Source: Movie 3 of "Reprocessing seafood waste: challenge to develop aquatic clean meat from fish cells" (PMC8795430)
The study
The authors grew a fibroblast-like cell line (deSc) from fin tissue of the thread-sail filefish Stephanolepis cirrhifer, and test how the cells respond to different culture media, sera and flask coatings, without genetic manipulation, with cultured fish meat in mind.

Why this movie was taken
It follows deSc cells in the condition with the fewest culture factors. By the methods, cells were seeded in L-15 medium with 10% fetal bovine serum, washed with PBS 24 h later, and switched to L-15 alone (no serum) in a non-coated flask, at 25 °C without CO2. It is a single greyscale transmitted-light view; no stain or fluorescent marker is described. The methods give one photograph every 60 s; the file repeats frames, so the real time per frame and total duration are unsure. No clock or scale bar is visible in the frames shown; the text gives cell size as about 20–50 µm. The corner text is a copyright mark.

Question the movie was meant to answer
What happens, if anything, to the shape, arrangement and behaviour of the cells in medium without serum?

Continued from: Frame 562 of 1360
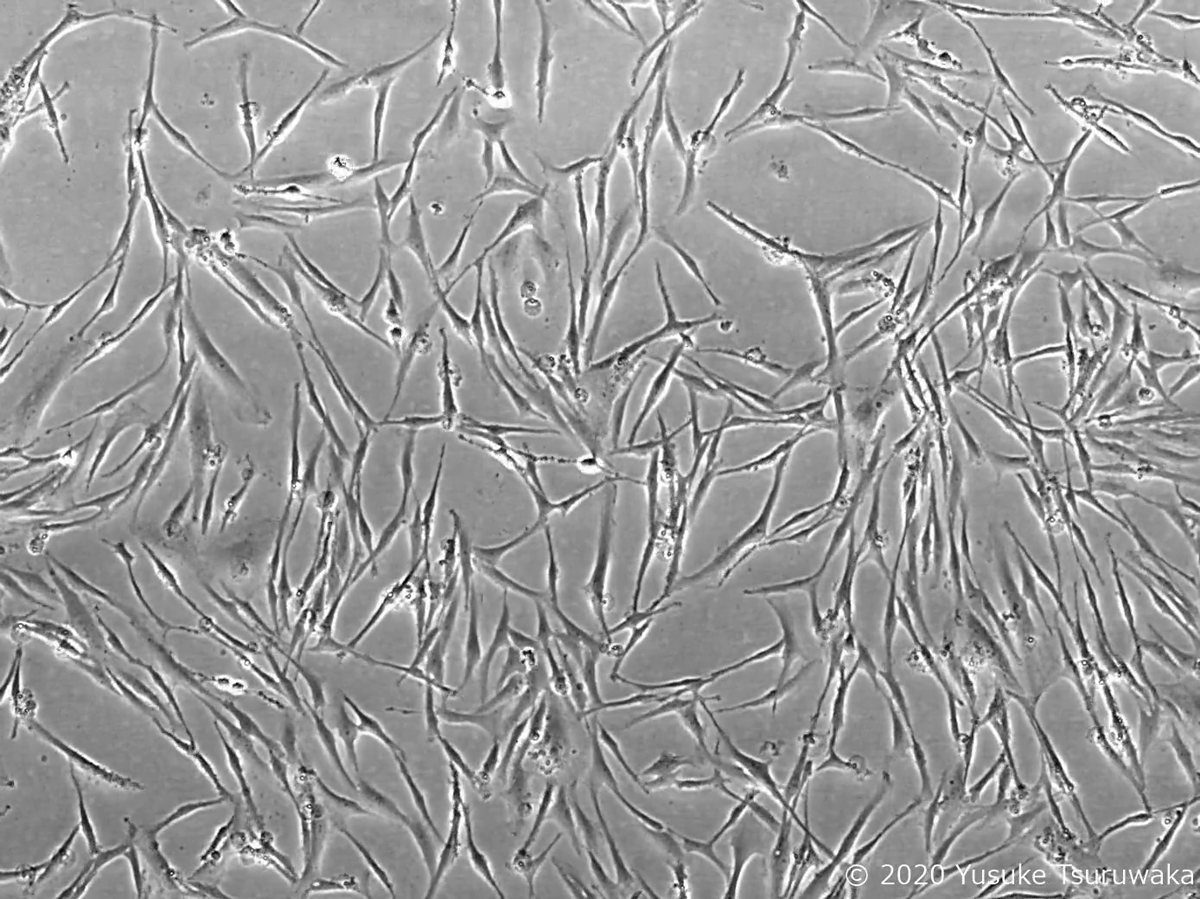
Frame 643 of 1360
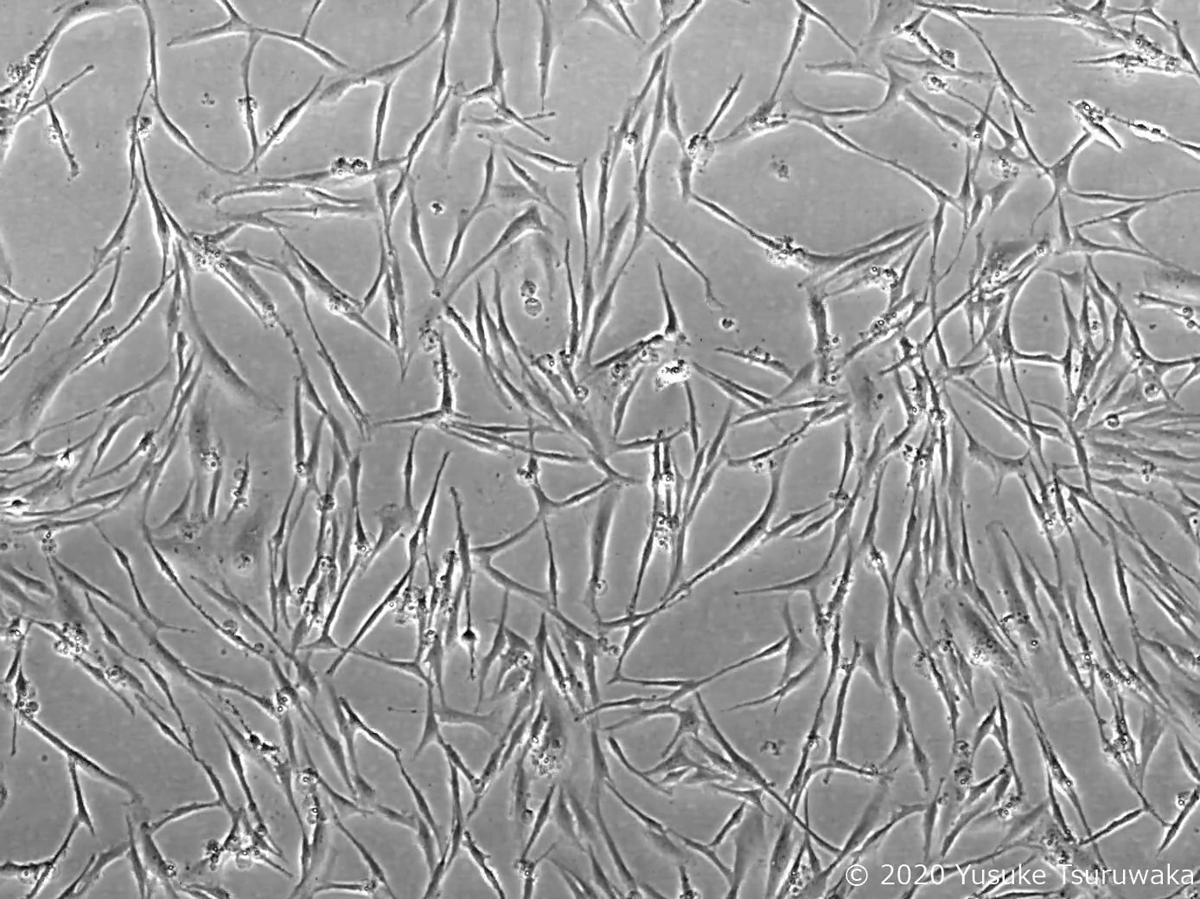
The deSc cells are still entering division without fresh serum. The rounded cell on the beaded tether beside the central bare area becomes two bodies in line, then quickly flattens into slender cells. A cell near the lower edge also rounds, pairs and re-spreads. These cells rounded well after earlier divisions had finished, so cycle activity persists, although late completion of a cycle begun in serum remains possible.

Another division appears to fail. In the central mesh, a spread cell rounds on a beaded retraction fibre and becomes a bright pair, but the pair does not flatten: it comes away from the fibre as a ragged, blebbing mass, so both daughters are probably dying. Loss of survival signalling or of anchorage as they left mitosis could explain this, but nothing here reports the cause. Near the upper left, one bright body rapidly becomes a vesicular cluster that never spreads, again favouring death over division.

The arched cell's extended arm now meets a spindle across the bare area, probably stabilised by new adhesions, while the stem below loses its upper link and shortens. A newly compact, teardrop-shaped cell in the central stream sits on a beaded fibre and is probably preparing to divide.

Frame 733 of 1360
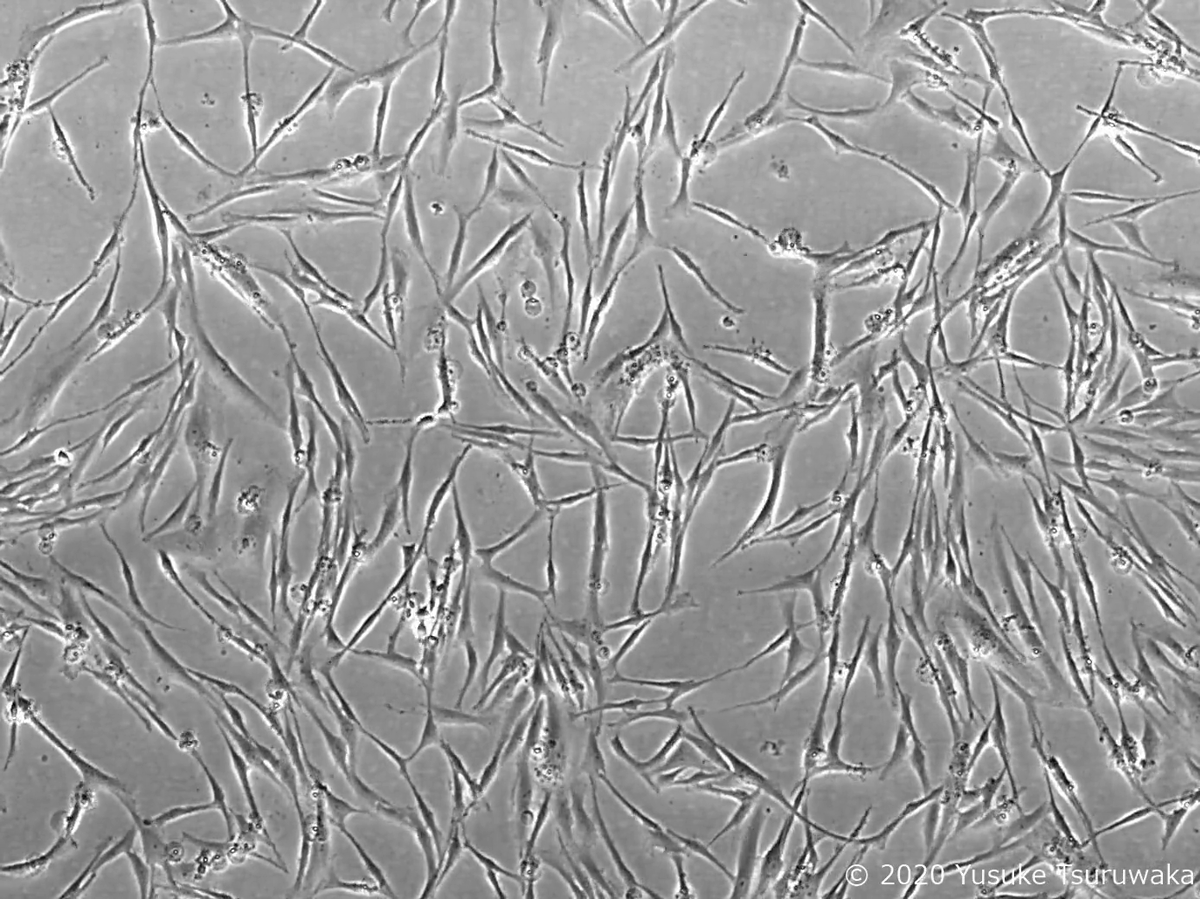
The deSc cells keep rounding and dividing well into the serum-free movie. The three-pointed cell between the central streams pulls in its arms, leaving a thin beaded fibre to its left, rounds, and becomes two bright adjoining bodies that have not yet flattened. Near the right edge, the refractile pair sends out slender arms, one bridging to a branched neighbour, so both adhesion and process growth still work after rounding. The teardrop cell left open earlier rounds on its fibre, becomes two bodies along that line and flattens into two slender cells lying end to end, which confirms division. Several spindles above it also round and re-spread quickly, probably completing mitosis.

Beside it, a cell among vesicles rounds, becomes two bodies and thins out, and just above a further cell has now become a bright pair; the vesicles around them make them look ragged, but this order fits division. Over the broad flat cell at left, a beaded spindle contracts, brightens, then becomes a vesicular cluster without re-spreading, which fits blebbing and apoptosis. Most neighbours hold their contacts, so turnover remains cell by cell.

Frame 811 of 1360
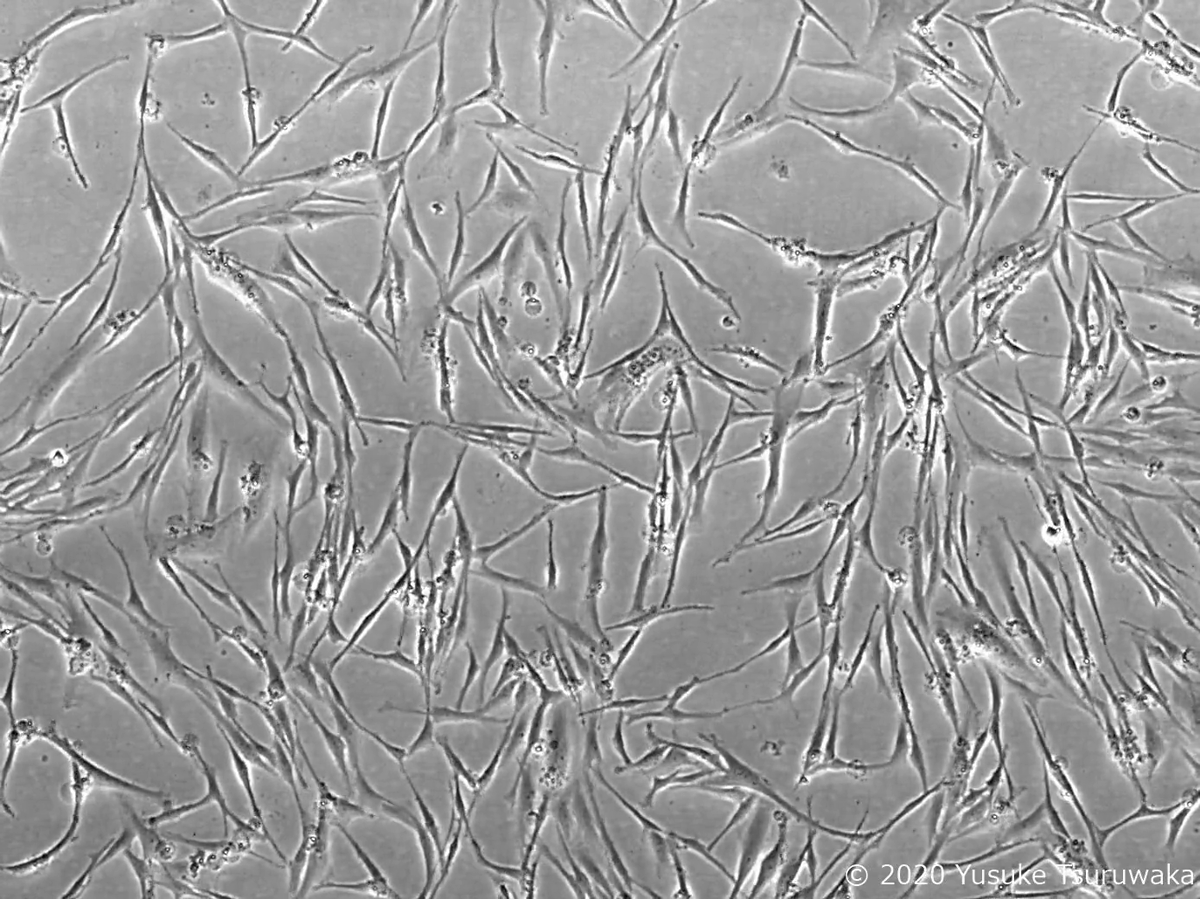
The deSc cells are still completing divisions without fresh serum, and re-spreading is fast. The bright pair between the central streams, left open last time, quickly flattens into slender cells along its old retraction fibre, so division is well supported there, and the pair among the vesicles of the central stream also thins into slender cells. At the head of the lower central fan, a cell rounds, becomes two bodies and soon loses its brightness among elongated cells; one in the right-hand stream does the same at almost the same time, and another there has just rounded, so entry into apparent mitosis persists.

Over the broad flat cell at left, a small angular cell pulls into a compact body on a beaded tail, then becomes a vesicular cluster that never re-spreads. This fits blebbing death like its neighbour's.

Near the upper right, a long spindle loses its link to the branch cell below, while a spindle above the arched cell joins its tip to a neighbour: contacts are exchanged, and the mesh holds.

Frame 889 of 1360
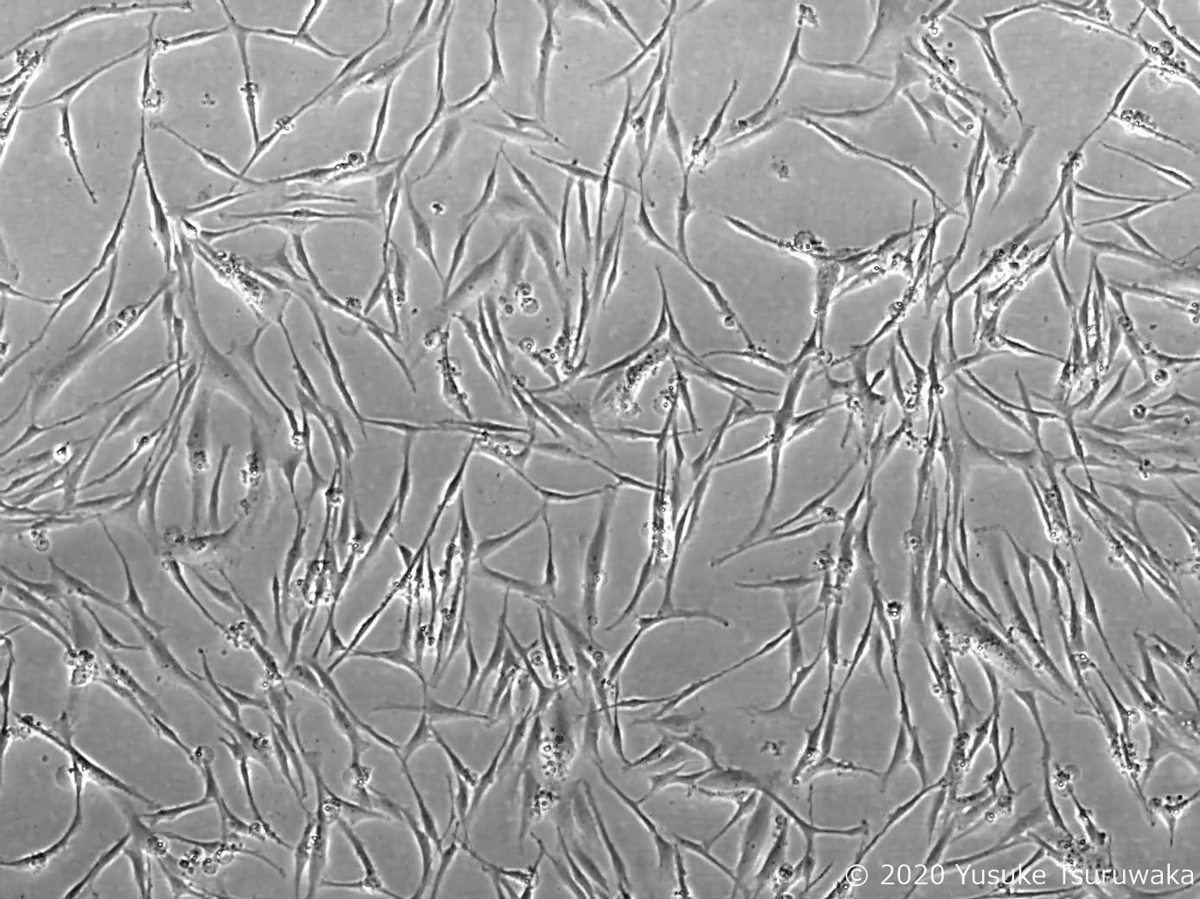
The deSc cells are still completing divisions without fresh serum, as the freshly rounded cell in the right-hand stream confirms: it becomes two adjoining bodies, then quickly loses its brightness among slender cells. A lower-left stream cell rounds later, stays bright for a while, pairs and then flattens just as quickly, so rounding outlasts re-spreading, probably because the old retraction fibres keep adhesions ready for the daughters. Elsewhere I find few new rounded cells, so division may be thinning out. At the head of the central-right stream, another cell contracts briefly and gives way to branched, spread cells, but I see no clear pair.

Death continues. In the lower-left mesh, a spread cell collapses abruptly into a bright ragged body and is left as a granular sphere with a pale bleb. Beside the central-right stream another cell turns bright and ragged, then leaves a dark vesicular clump that has not re-spread. A small round body at a process tip below it shifts but never flattens, suggesting a carried remnant.

Beneath the arched cell, two spindles meet tip to tip, extending the chain toward its foot, while its free arm shortens slightly. Migration thus keeps rewiring an attached mesh.

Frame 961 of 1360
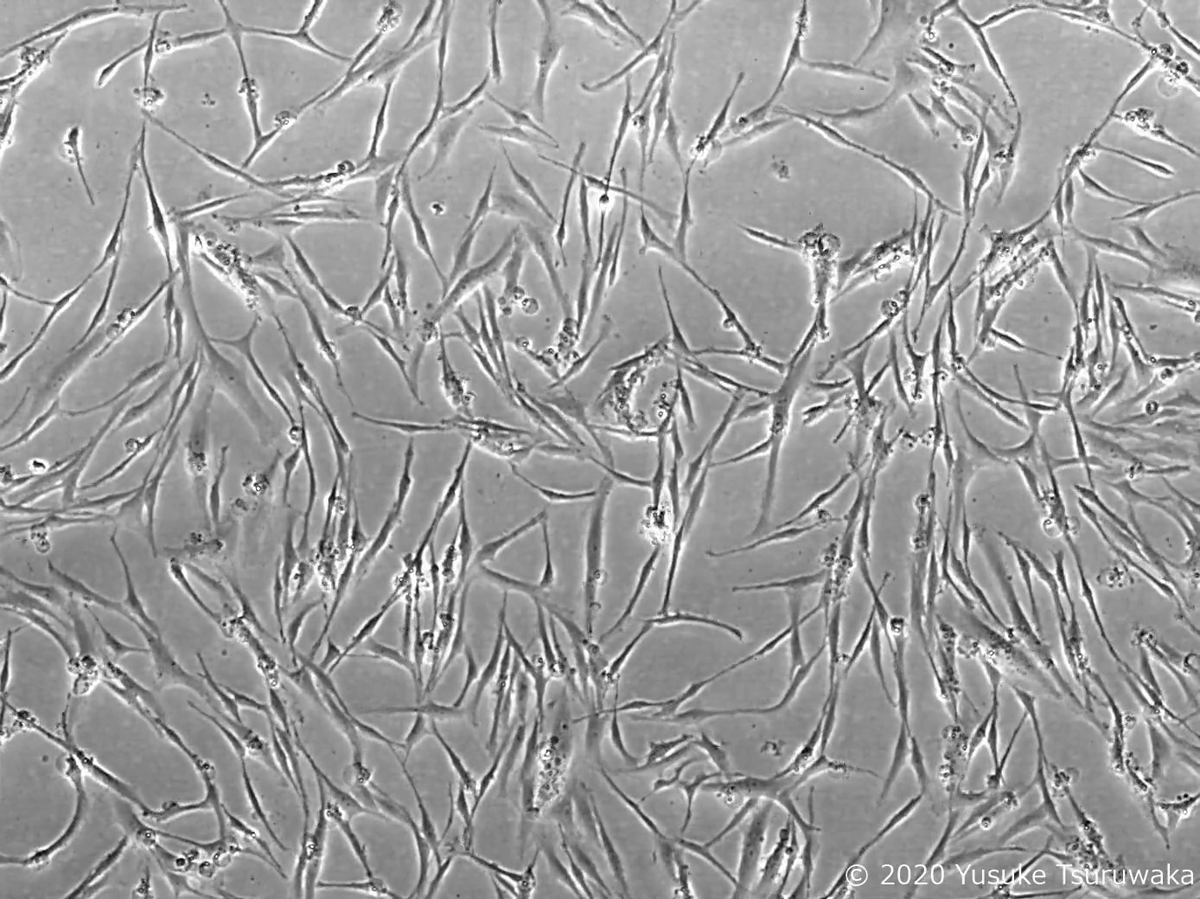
Abrupt deaths now stand out more than divisions among the deSc cells. In the upper part of the right-hand stream, a broad spread cell collapses within a single step into a bright ragged body and leaves a granular remnant against its neighbour's tip. A cell at the lower-left edge and one in the left-hand stream do the same, and farther down the right-hand stream a vesicle-bearing spindle collapses into the granular cluster that now lies there. None pairs or re-spreads, which fits blebbing death. At the upper-left junction, a round refractile body beside a neighbour that breaks into vesicles stays compact throughout, so it is probably detached or dying as well.

Division has not quite stopped. Near the upper left, a spindle rounds, separates into two bodies and thins out again, probably a mitosis, and a freshly rounded cell sits on its fibre among the upper central spindles.

Near the upper-left edge, the spindle parts from the long curved process. It contracts into a beaded body with a short tail while the process shortens, as expected if contraction overcame its adhesion; retraction and early death both remain possible. In the centre, a granular cell spreads broadly, then becomes a crescent around bare space, and a spindle just below compacts raggedly among vesicles. Most of the mesh holds.

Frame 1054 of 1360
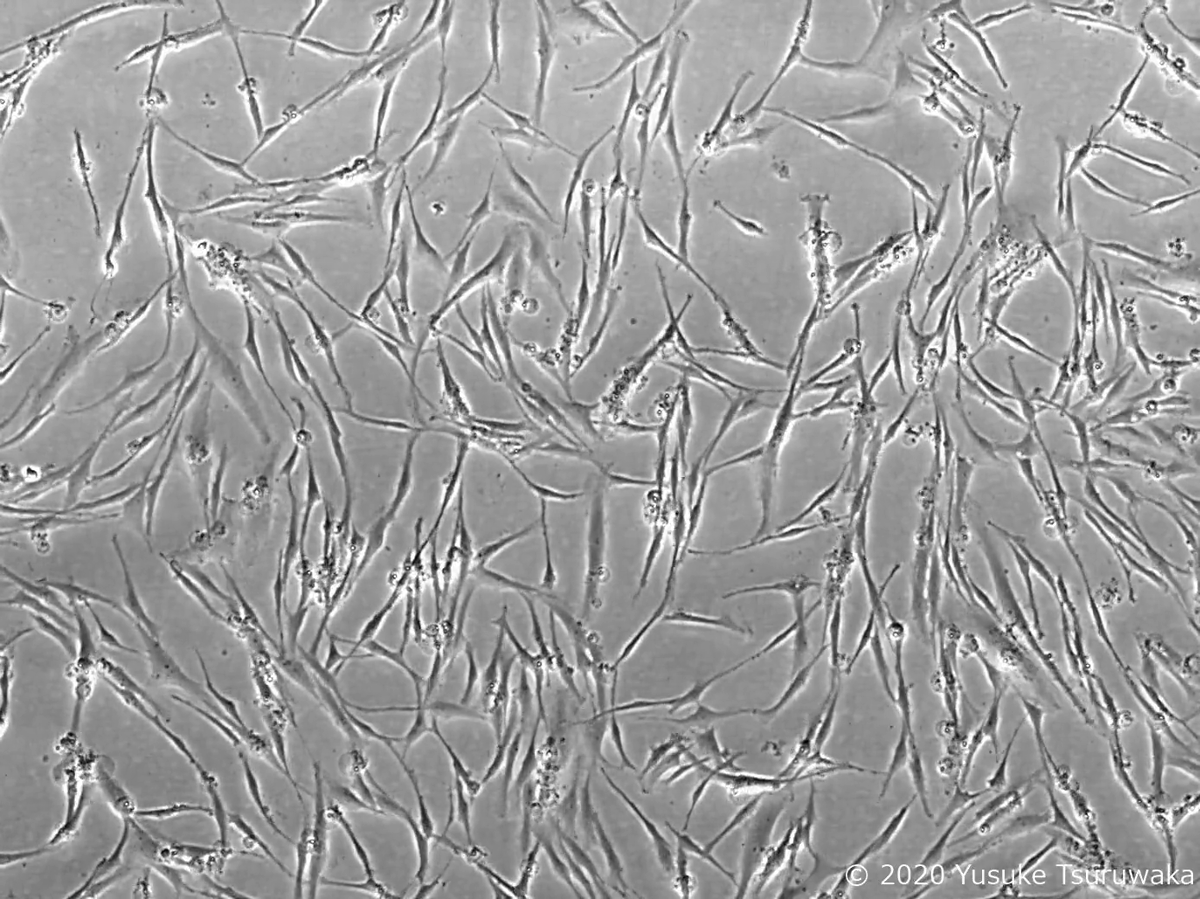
The deSc cells are mainly breaking and remaking contacts, with one clear division. The rounded cell among the upper central spindles becomes two bodies in line on its beaded fibre, one just under a crossing process, then flattens into slender cells along that axis, which fits mitosis. No brightly rounded successor is obvious now, but one interval cannot show that division is stopping.

The beaded cell near the upper left, left open last time, lengthens gradually into a smooth spindle, so its shortening was retraction, not early death. Just below it, a long leg of the inverted V lets go of its lower neighbour and shortens, trailing a thin curled fibre, probably because actomyosin tension exceeded its adhesion there. A spindle likewise parts from the vesicle-topped cell and lies alone in bare space.

The granular crescent draws in and becomes a diagonal strip, so its bare space disappears by contraction; its health is uncertain. In the lower-left mesh, the long spindle bridging the corner collapses and the link is lost, leaving ragged vesicular bodies with pale blebs that do not re-spread, so it probably died. The ragged spindle below the crescent likewise stays as a cluster of vesicles, which favours death.

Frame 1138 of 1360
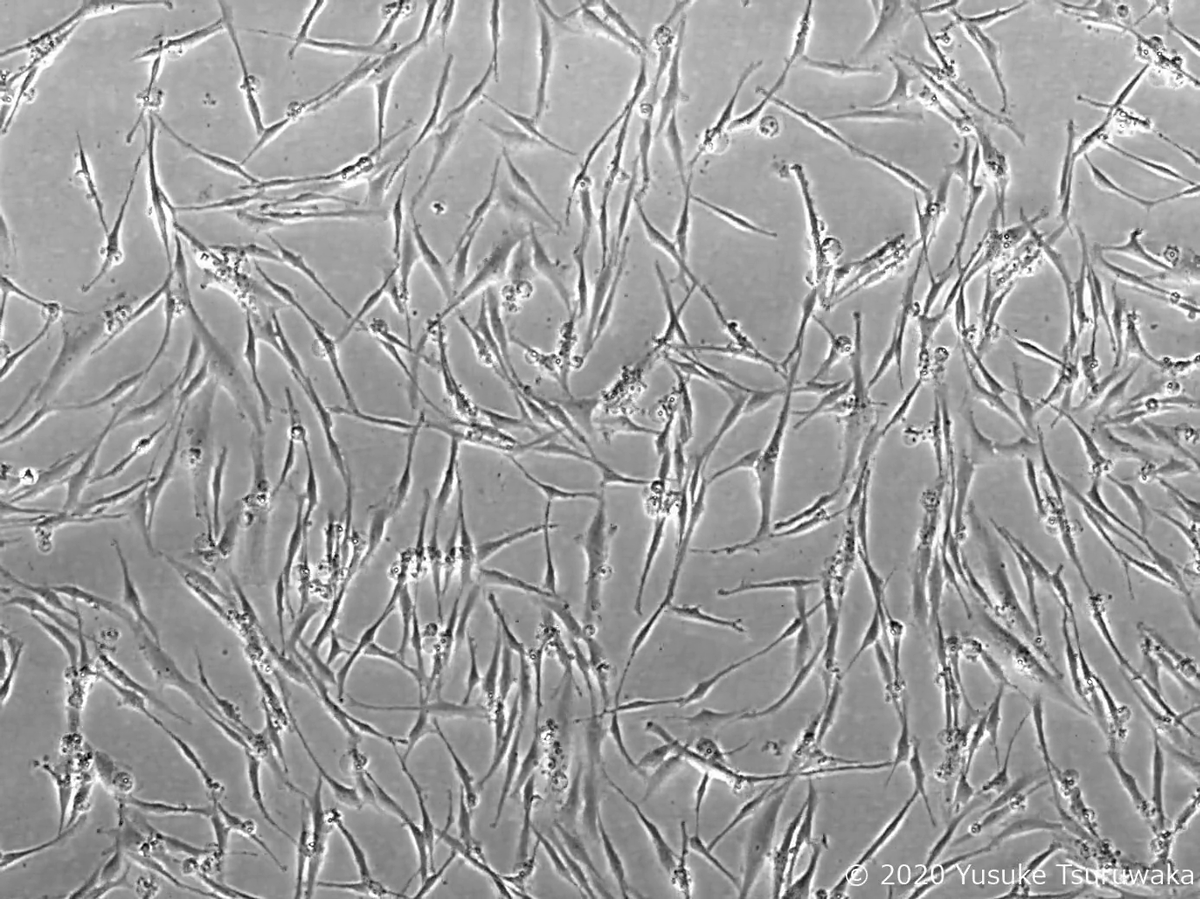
The deSc cells are spending this interval mainly on changing shape and rebuilding contacts, so polarity and migration persist without serum. The vesicle-topped cell gradually loses its broad, blunt front and becomes a narrow process, while vesicles gather nearer its base. To its right, the thin fan under another vesicular cluster also draws in, leaving slender cells. Weaker Rac-driven protrusion or stronger contraction could explain both; neither cell rounds up.

Contact loss is again reversible. The isolated spindle left of the vesicle-topped cell lengthens at both ends toward the neighbouring chain, and near the upper left the recovered spindle now meets the inverted V's free leg. A process from the lower central fan also reaches a vertical spindle.

I see no clear new mitotic pair, so division may be slowing, though brief ones could be missed. The ragged bodies in the lower-left mesh have not re-spread, which favours death there. The new vesicular sphere beside the upper branch could be a drifting remnant.

